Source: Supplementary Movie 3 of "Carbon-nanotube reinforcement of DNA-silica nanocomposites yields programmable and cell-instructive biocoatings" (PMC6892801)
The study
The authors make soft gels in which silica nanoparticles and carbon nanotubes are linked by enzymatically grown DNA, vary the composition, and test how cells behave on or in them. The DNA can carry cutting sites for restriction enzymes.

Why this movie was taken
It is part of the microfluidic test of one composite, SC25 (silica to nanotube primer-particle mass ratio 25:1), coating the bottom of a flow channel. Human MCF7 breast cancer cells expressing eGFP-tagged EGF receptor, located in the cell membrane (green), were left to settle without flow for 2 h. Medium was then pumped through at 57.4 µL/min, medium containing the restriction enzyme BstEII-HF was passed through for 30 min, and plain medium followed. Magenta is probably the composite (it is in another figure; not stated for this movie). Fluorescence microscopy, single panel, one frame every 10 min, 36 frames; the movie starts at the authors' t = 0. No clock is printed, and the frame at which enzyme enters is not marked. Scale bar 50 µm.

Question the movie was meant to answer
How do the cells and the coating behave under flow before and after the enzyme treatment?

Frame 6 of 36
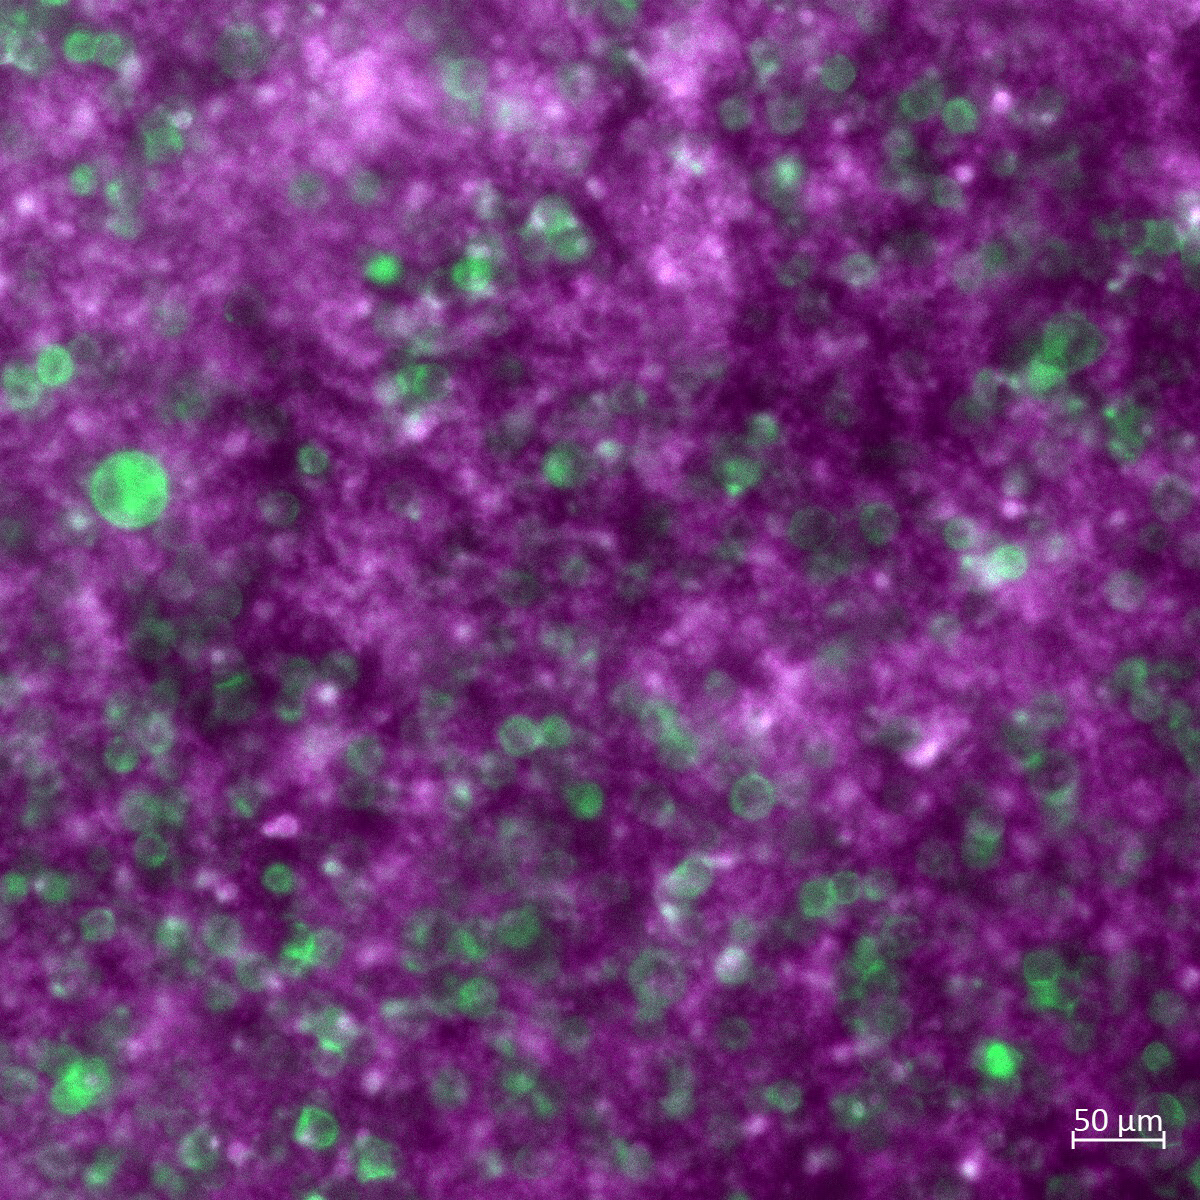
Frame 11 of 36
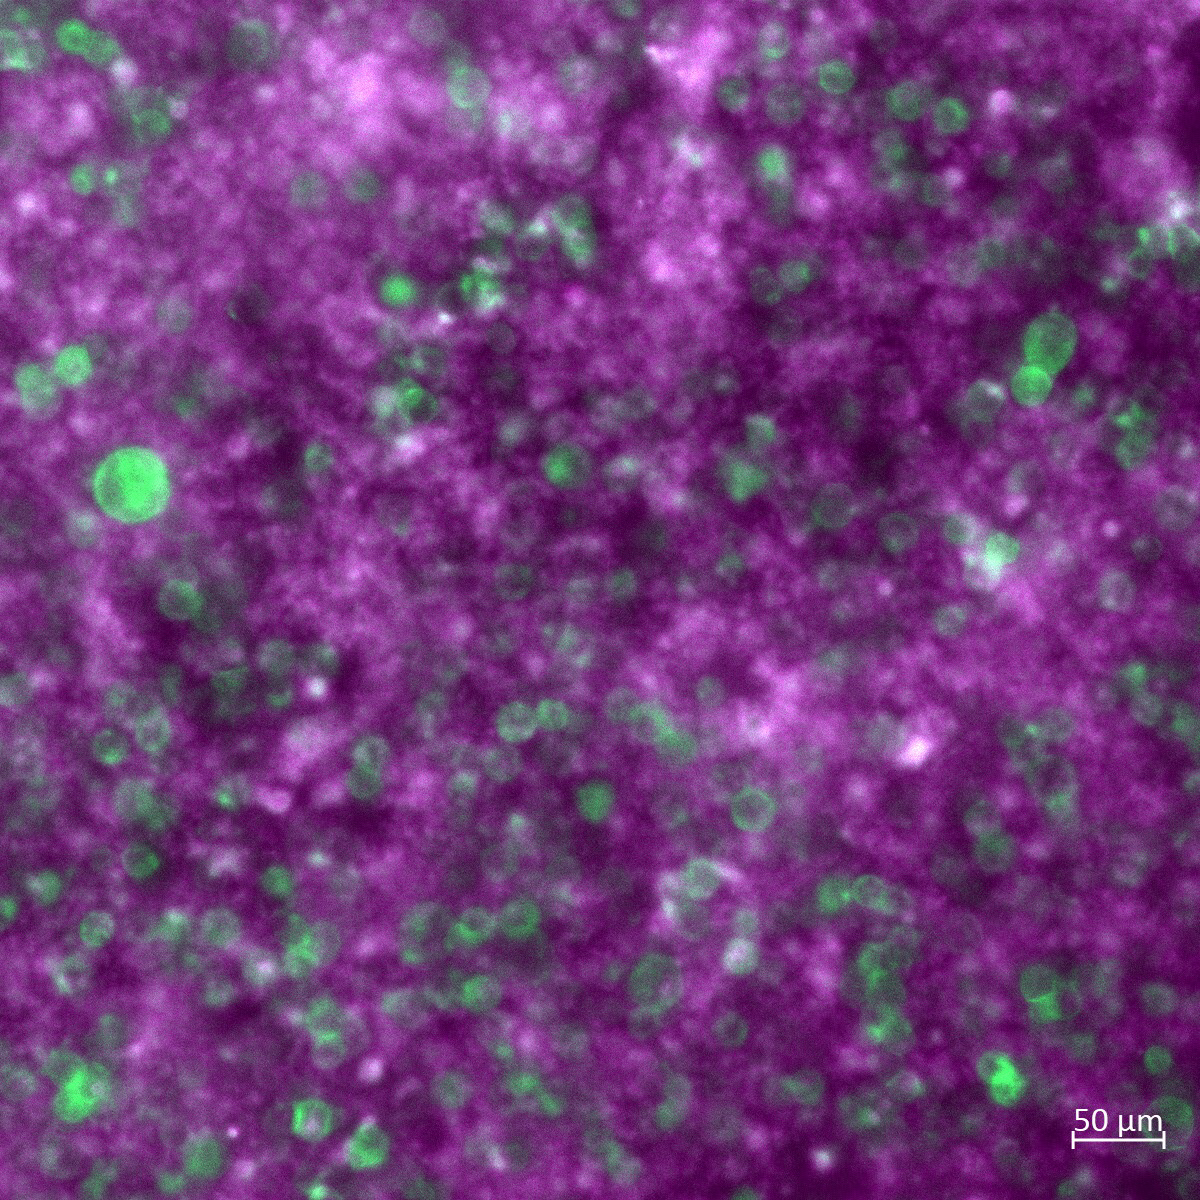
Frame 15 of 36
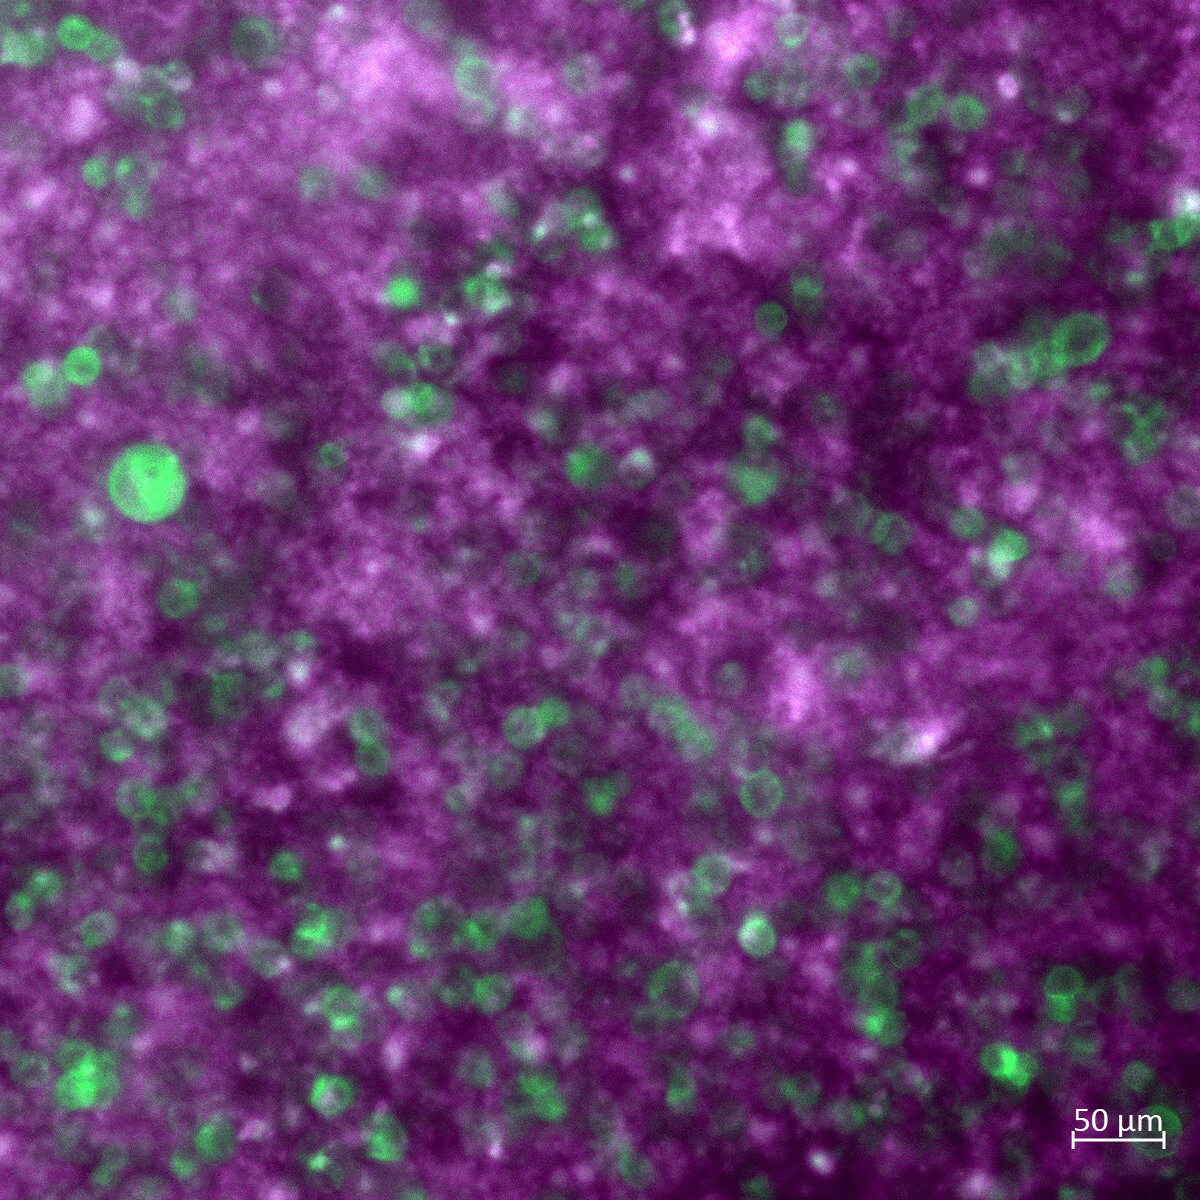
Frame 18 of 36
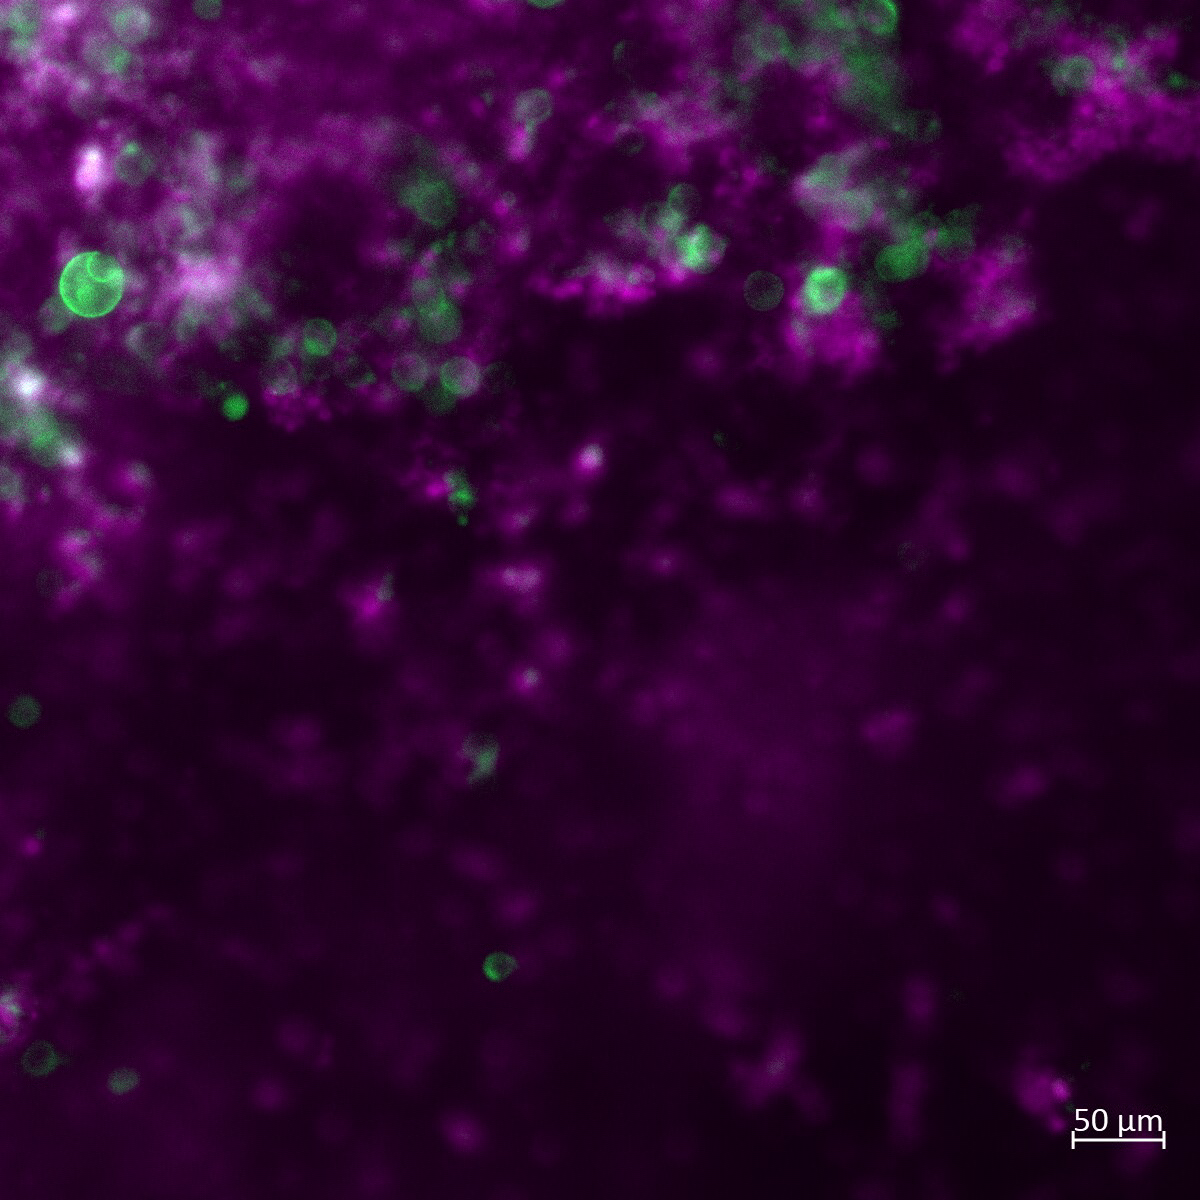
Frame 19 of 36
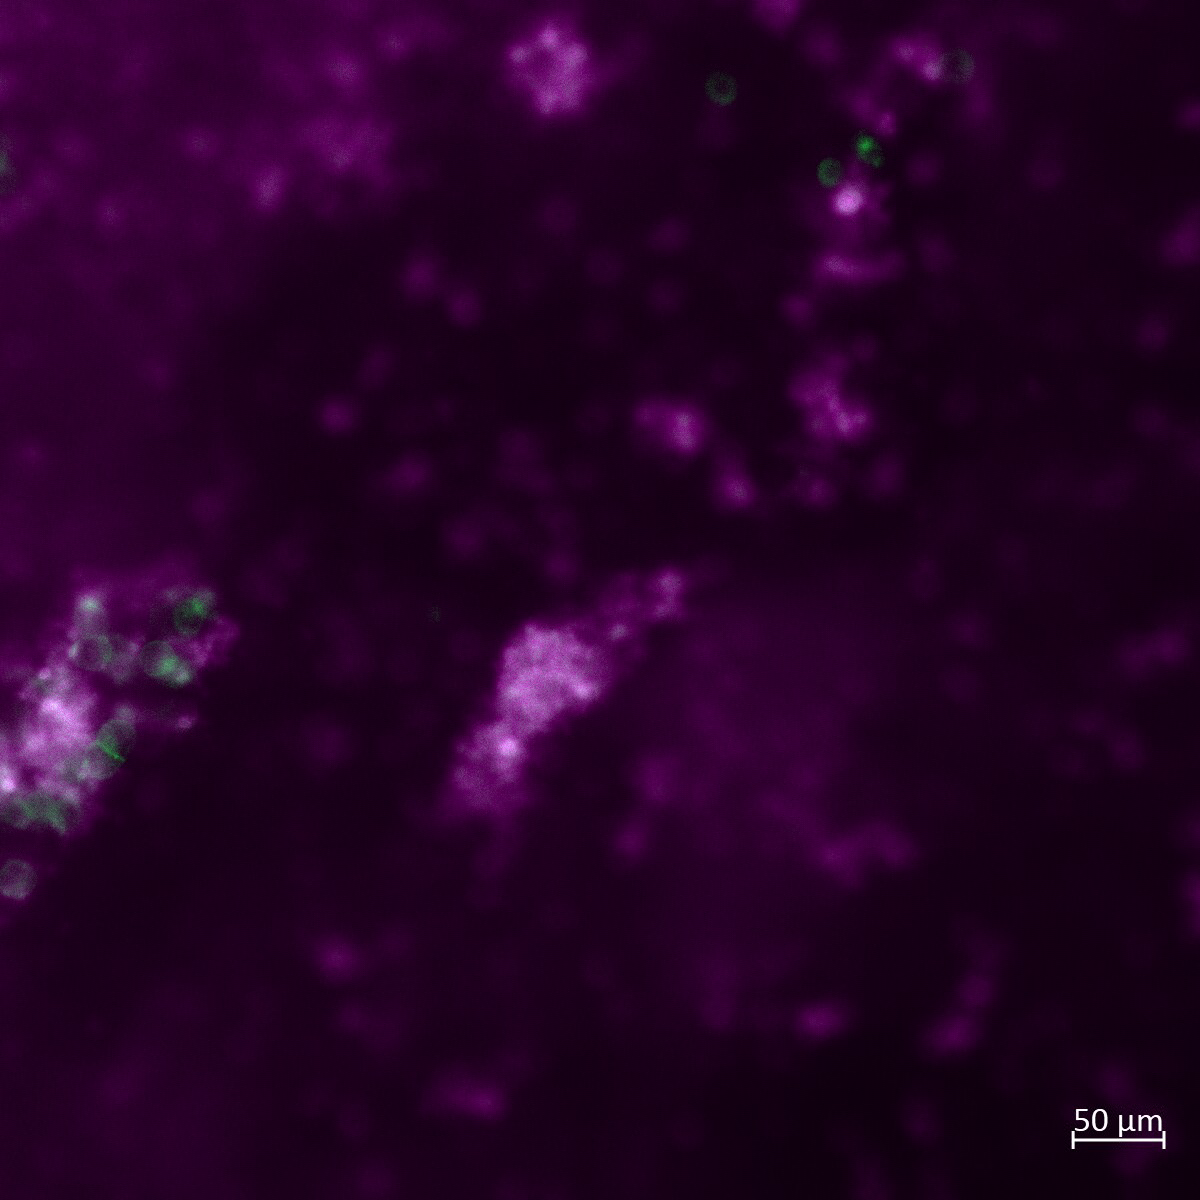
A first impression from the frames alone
The gel yields by runaway creep, then pivots and tears, rather than eroding. After about two hours of near-stasis, the gel and its cells reverse their early drift. They then move in growing 10-minute steps (giant cell about 12, 31 and 82 µm), and the last step turns about 60° as the sheet rips. Established: accelerating creep before rupture is typical of networks whose remaining bonds carry more load as others are lost. Inference: BstEII cutting, with drag redistributed onto uncut DNA links, would give this lag, acceleration and sudden loss. The creep phase would then be an early sign of release. The turn suggests one anchored region outlasted the rest.

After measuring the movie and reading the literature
DNA gel deforms, thins and breaks into pieces
In one recording, a cell-covered DNA gel visibly deformed and thinned for about 20 minutes before it broke up and washed away, but the film shows neither when the cutting enzyme arrived nor that the gel turned as a sheet.

This is one recording, and the test that matters most, the same flow without active enzyme, does not exist in it or in the two other movies. What causes the movement is therefore untested.

The movement itself is there. The giant cell takes steps of 4, 3, 13, 30 and 83 µm from frame 13 to 18. Over the field, median steps are 2.9, 4.6, 10.8 and 17.3 µm up to frame 17, after about two hours at 1-2 µm.

What part is the gel giving way? The view is not fixed: after the gel had gone, the whole scene jumped by 16 and then 48 µm without changing shape. At 13→14 and 14→15 only 5 of 100 and 10 of 99 blocks depart from a rigid shift more than usual, no more than single quiet steps. At 15→16 and 16→17 it is 37 of 63 and 34 of 48, and the later rigid jumps show that a shifting stage does not produce this. So deformation is seen in two intervals; an accelerating creep from frame 13 is not established.

The turn is not supported. It rests on one large cell, and none of 11 neighbouring patches could be plausibly matched into frame 18, although an imposed 60° turn is recovered in 6 of 6. Nor does the gel simply rip. It darkens unevenly from frame 14, most at the bottom right, and pieces keep leaving until frame 26. Against the thinning reading, frames 1-4 also darken without loss.

The enzyme is the likely cause of the final loss. The channel was flushed fourteen times faster before seeding, and gel debris comes out with the cells. But enzyme entry is unmarked. Methods put it near frame 16, after faster movement begins at 13→14; the 'Before' panel fits frames 12-15 rather than frame 1, which leaves the clock uncertain. In still medium, digestion leaves a thinner sheet in place, so flow or a disturbance at the reservoir switch may be needed as well.

The paper reports release of live cells and loss of the coating, not the movement before it. Rising strain before failure is known in stressed gels, and enzymatic softening in DNA gels. What is left as new is small: uneven deformation of this gel over about 20 minutes before break-up, once. The load-sharing mechanism and the anchored flank remain inference.

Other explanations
1. Rigid chip, stage or tubing movement. For: jumps of 16 and 48 µm later; only 5/100 and 10/99 blocks deform at 13→15. Against as whole account: the rigid-jump controls give residuals of 0.5-0.8 µm, against 4.8 and 7.0 µm at 15→17. About 50% for the 13→15 movement; <5% as whole account.
2. Tertiary creep by bond cutting and load redistribution (the reader's). For: growing steps, then loss. Against: four usable intervals, two of them possibly rigid shift; no control; enzyme time unmarked. About 15%.
3. Disturbance at the pump or buffer switch, or a bubble, tearing a weakened gel. For: the reservoir had to be exchanged (SI Fig. 46 lists medium with cells or medium, buffer and enzyme); sudden loss within 10 min. Against: growth over several frames; no bubble seen. About 20%.
4. Slow failure under flow or in medium, without enzyme. For: onset before the nominal enzyme time. Against: survived the faster flush; nearly still for 2 h. About 10%.
5. Focus or bleaching only. For: frames 1-4 darken similarly. Against: 71 of 111 matched blocks deform at 15→17; the gel is gone afterwards. <3%.
Rivals 1-4 can act together, so the figures do not sum to 100%.

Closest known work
Nearest opened: PMC6892801 (source) reports enzymatic loss of this gel under flow, before and after only. PMC10933735 (opened in passages): model of gels under constant stress, with a rate minimum and accelerating strain to sudden failure; no enzyme or channel. PMC13439265 (opened in passages): restriction enzymes steadily lower the viscosity of a susceptible DNA nanostar gel; no flow load or rupture.
Abstract only: PMC4940411, collagenase on strained lung tissue; PMC9544383, biofilm detachment model.
LEFT AS NEW: only that this gel deforms unevenly in the two 10 min intervals before it breaks up, in one recording.

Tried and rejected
Whole-gel pivot: rotation fits, rotated-patch search with mirror null and a synthetic 60° control; unsupported, 0 of 11 patches. Form of the acceleration: not fitted, too few intervals. Phase correlation failed for a software reason, replaced by NCC. Registrations 18→19, 22→23 and 25→26 are too poor (NCC ≤0.27). Block matching at 17→18 gives 10-11 of 100 scattered blocks, not used. Darkening as proof of thinning: weakened because frames 1-4 darken too. Vertical lift: the giant cell blurs at 17 and sharpens at 18, not measurable in one plane.

